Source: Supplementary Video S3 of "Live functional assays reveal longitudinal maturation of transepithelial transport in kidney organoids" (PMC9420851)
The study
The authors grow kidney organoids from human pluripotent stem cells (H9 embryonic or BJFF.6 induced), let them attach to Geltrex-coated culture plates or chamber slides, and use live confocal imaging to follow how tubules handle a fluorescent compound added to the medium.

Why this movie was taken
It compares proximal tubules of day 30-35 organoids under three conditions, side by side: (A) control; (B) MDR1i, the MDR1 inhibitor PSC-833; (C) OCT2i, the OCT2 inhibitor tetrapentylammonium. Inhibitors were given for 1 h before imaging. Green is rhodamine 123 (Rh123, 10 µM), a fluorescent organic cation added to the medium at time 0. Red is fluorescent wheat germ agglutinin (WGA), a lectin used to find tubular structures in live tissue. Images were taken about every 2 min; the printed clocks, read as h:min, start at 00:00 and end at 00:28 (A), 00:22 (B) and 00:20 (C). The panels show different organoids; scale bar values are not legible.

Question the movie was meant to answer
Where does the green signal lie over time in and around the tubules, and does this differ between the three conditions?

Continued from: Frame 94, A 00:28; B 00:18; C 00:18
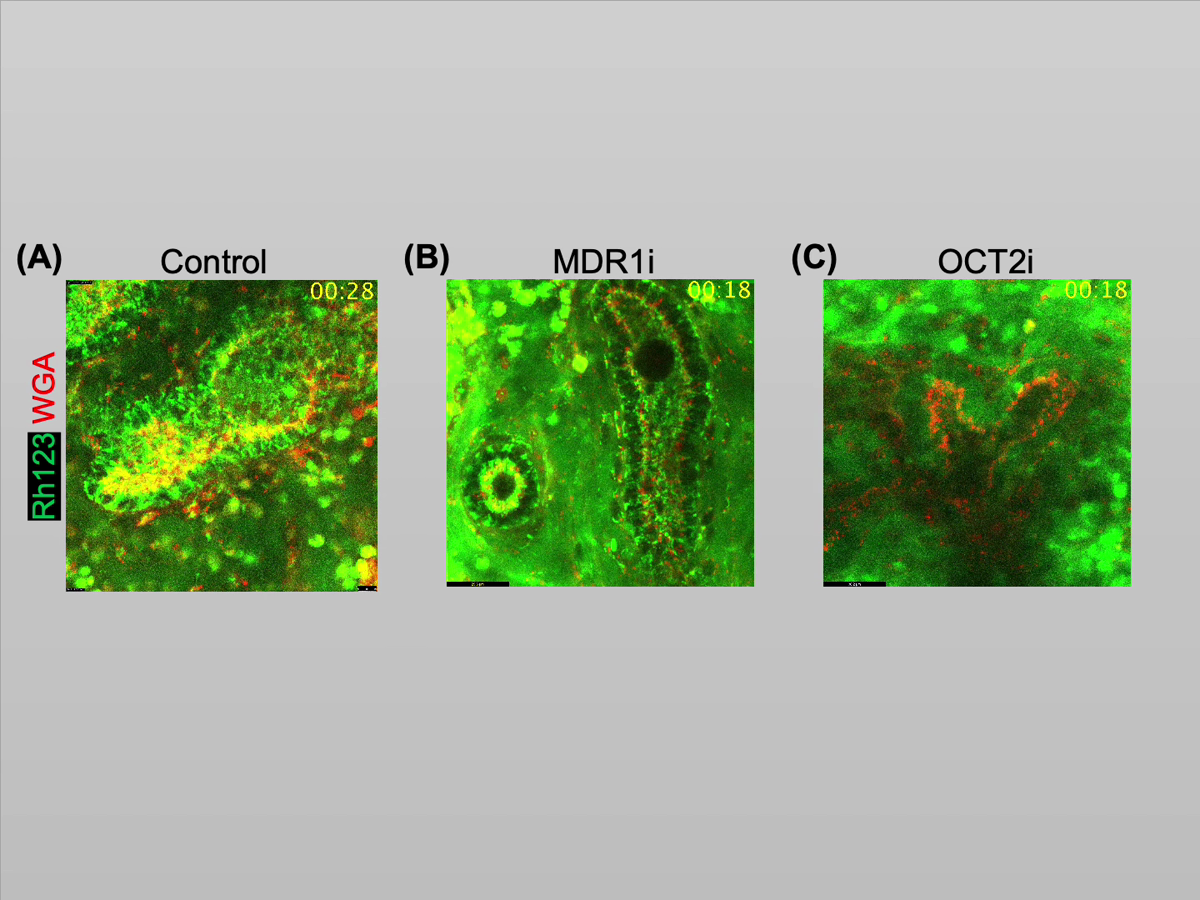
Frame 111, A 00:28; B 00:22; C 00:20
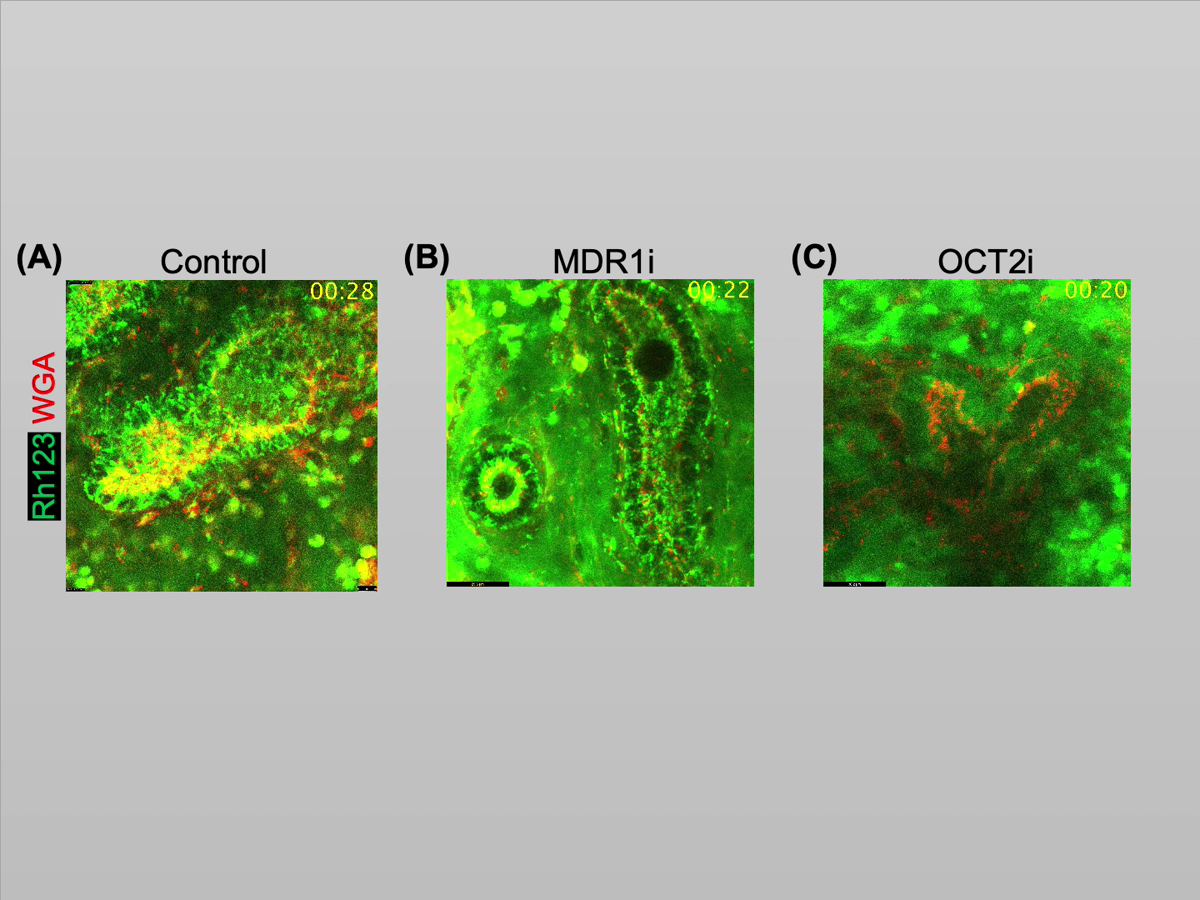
MDR1i tubule cells are still loading Rh123 when their record ends at 22 minutes, with no visible plateau along the long tubule. Over the last 4 minutes, rods and spots brighten there and link up between the dark, probable nuclei, so that labelled cytoplasm now runs from the apical to the basal side of many cells. This fits mitochondria filling throughout the cell. The signal along the tubule's middle is also made of discrete rods, so it is probably apical cytoplasm grazed by the section, not secreted dye. The cross-cut ring has reached the display's ceiling, while the lumen inside it holds only about a quarter of that signal and less than half that of the stroma, consistent with blocked export.

OCT2i tubule cells end at 20 minutes still without clear rods beside dye-rich stroma. Their diffuse Rh123 signal has, however, risen slowly throughout and is about three times its starting level. Entry is therefore weaker or less concentrated than in MDR1i, as reduced basolateral transport would predict, but it is not absent.

Together, the three conditions fit OCT-dependent entry followed by MDR1-dependent apical export. The entry step is better supported, although OCT1 is reported to carry Rh123 as well as OCT2 (PMC3314654), so the inhibitor's effect does not single out OCT2. The export step is less certain, because control cells also retain dye, the control's luminal signal is mixed with epithelium, and each condition shows a different organoid.

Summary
Proximal tubule cells move organic cations from blood side to lumen: in native kidney, OCT2 admits them basolaterally and MDR1 pumps its substrates out apically. Mitochondrial potential also traps Rh123 inside cells, so the signal reflects entry, storage and export together. Control cells held faint thread-like structures, probably mitochondria, at the start and loaded them clearly by 8 minutes. Rh123 overlapped the WGA-rich apical zone strongly by 16 minutes, and a rounded, initially dark space rose steadily to more than five times its starting signal by 28, while stroma hardly changed. With MDR1 inhibited, cells were nearly dark at 2 minutes and by 6 had strong apical spots and weaker basal ones. The apical spots formed a bright ring by 10 to 12, and rods filled the cytoplasm around dark, probable nuclei from 16 to 22. The cross-cut lumen stayed at a fifth to a quarter of the ring's signal. With OCT2 inhibited, tubule cells showed no clear rods through 20 minutes despite dye-rich stroma, but their diffuse signal roughly tripled. This pattern fits OCT-dependent entry followed by MDR1-dependent export.

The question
The movie answers it partly. Rh123 lies in control epithelium, strongly over the apical WGA zone, and increasingly in the rounded space (8 to 28 minutes). Under MDR1 inhibition it lies inside the cells around a comparatively dark lumen (6 to 22 minutes). Under OCT2 inhibition it is brightest in stroma and only diffuse in the tubules (6 to 20 minutes). The conditions therefore differ, most clearly between MDR1i and OCT2i at 6, 12 and 16 minutes. Reduced entry is well supported, though not specifically through OCT2, since OCT1 is reported to carry Rh123 too (PMC3314654). Blocked export is weaker, because control cells also retain dye, the control's rounded space contains epithelial threads as well as smooth haze, and starting levels differ. A companion movie helps: in a day-35 organoid labelled without inhibitor, an open lumen fills smoothly to about 85% of the stromal signal by 22 minutes, against less than half in the MDR1i cross-cut lumen. One organoid per condition still cannot exclude differences in maturity or dye access.

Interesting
First, MDR1i cells load most strongly on the apical side, although dye probably enters basally. Weaker basal spots are present by 6 minutes too, so this is a difference in amount more than in order. Apical mitochondria may be more numerous or more energized, or some spots may be vesicles; mature proximal tubules have many basal mitochondria. Mitochondrial and endosomal markers, plus an uncoupler, would separate these.

Second, stroma brightens about threefold in MDR1i and less in OCT2i, but hardly in control, where it started bright. PSC-833 is not needed to explain this, because stroma also brightens about two-and-a-half-fold in the companion organoid labelled without inhibitor. Different starting levels, perhaps from how quickly dye reached the tissue before the first image, are a simpler guess. Imaging the same organoid from before dye addition would test it.

Third, a sharply rounded space within the long MDR1i tubule stays dark while surrounding cells load, ending at under a third of the signal along the tubule's middle. It could be a sealed pocket of lumen or a large vacuole; it looks larger than the probable nuclei. Its relative exclusion of dye is clear, its identity a guess. Z-stacks with apical-membrane and nuclear labels would settle it.

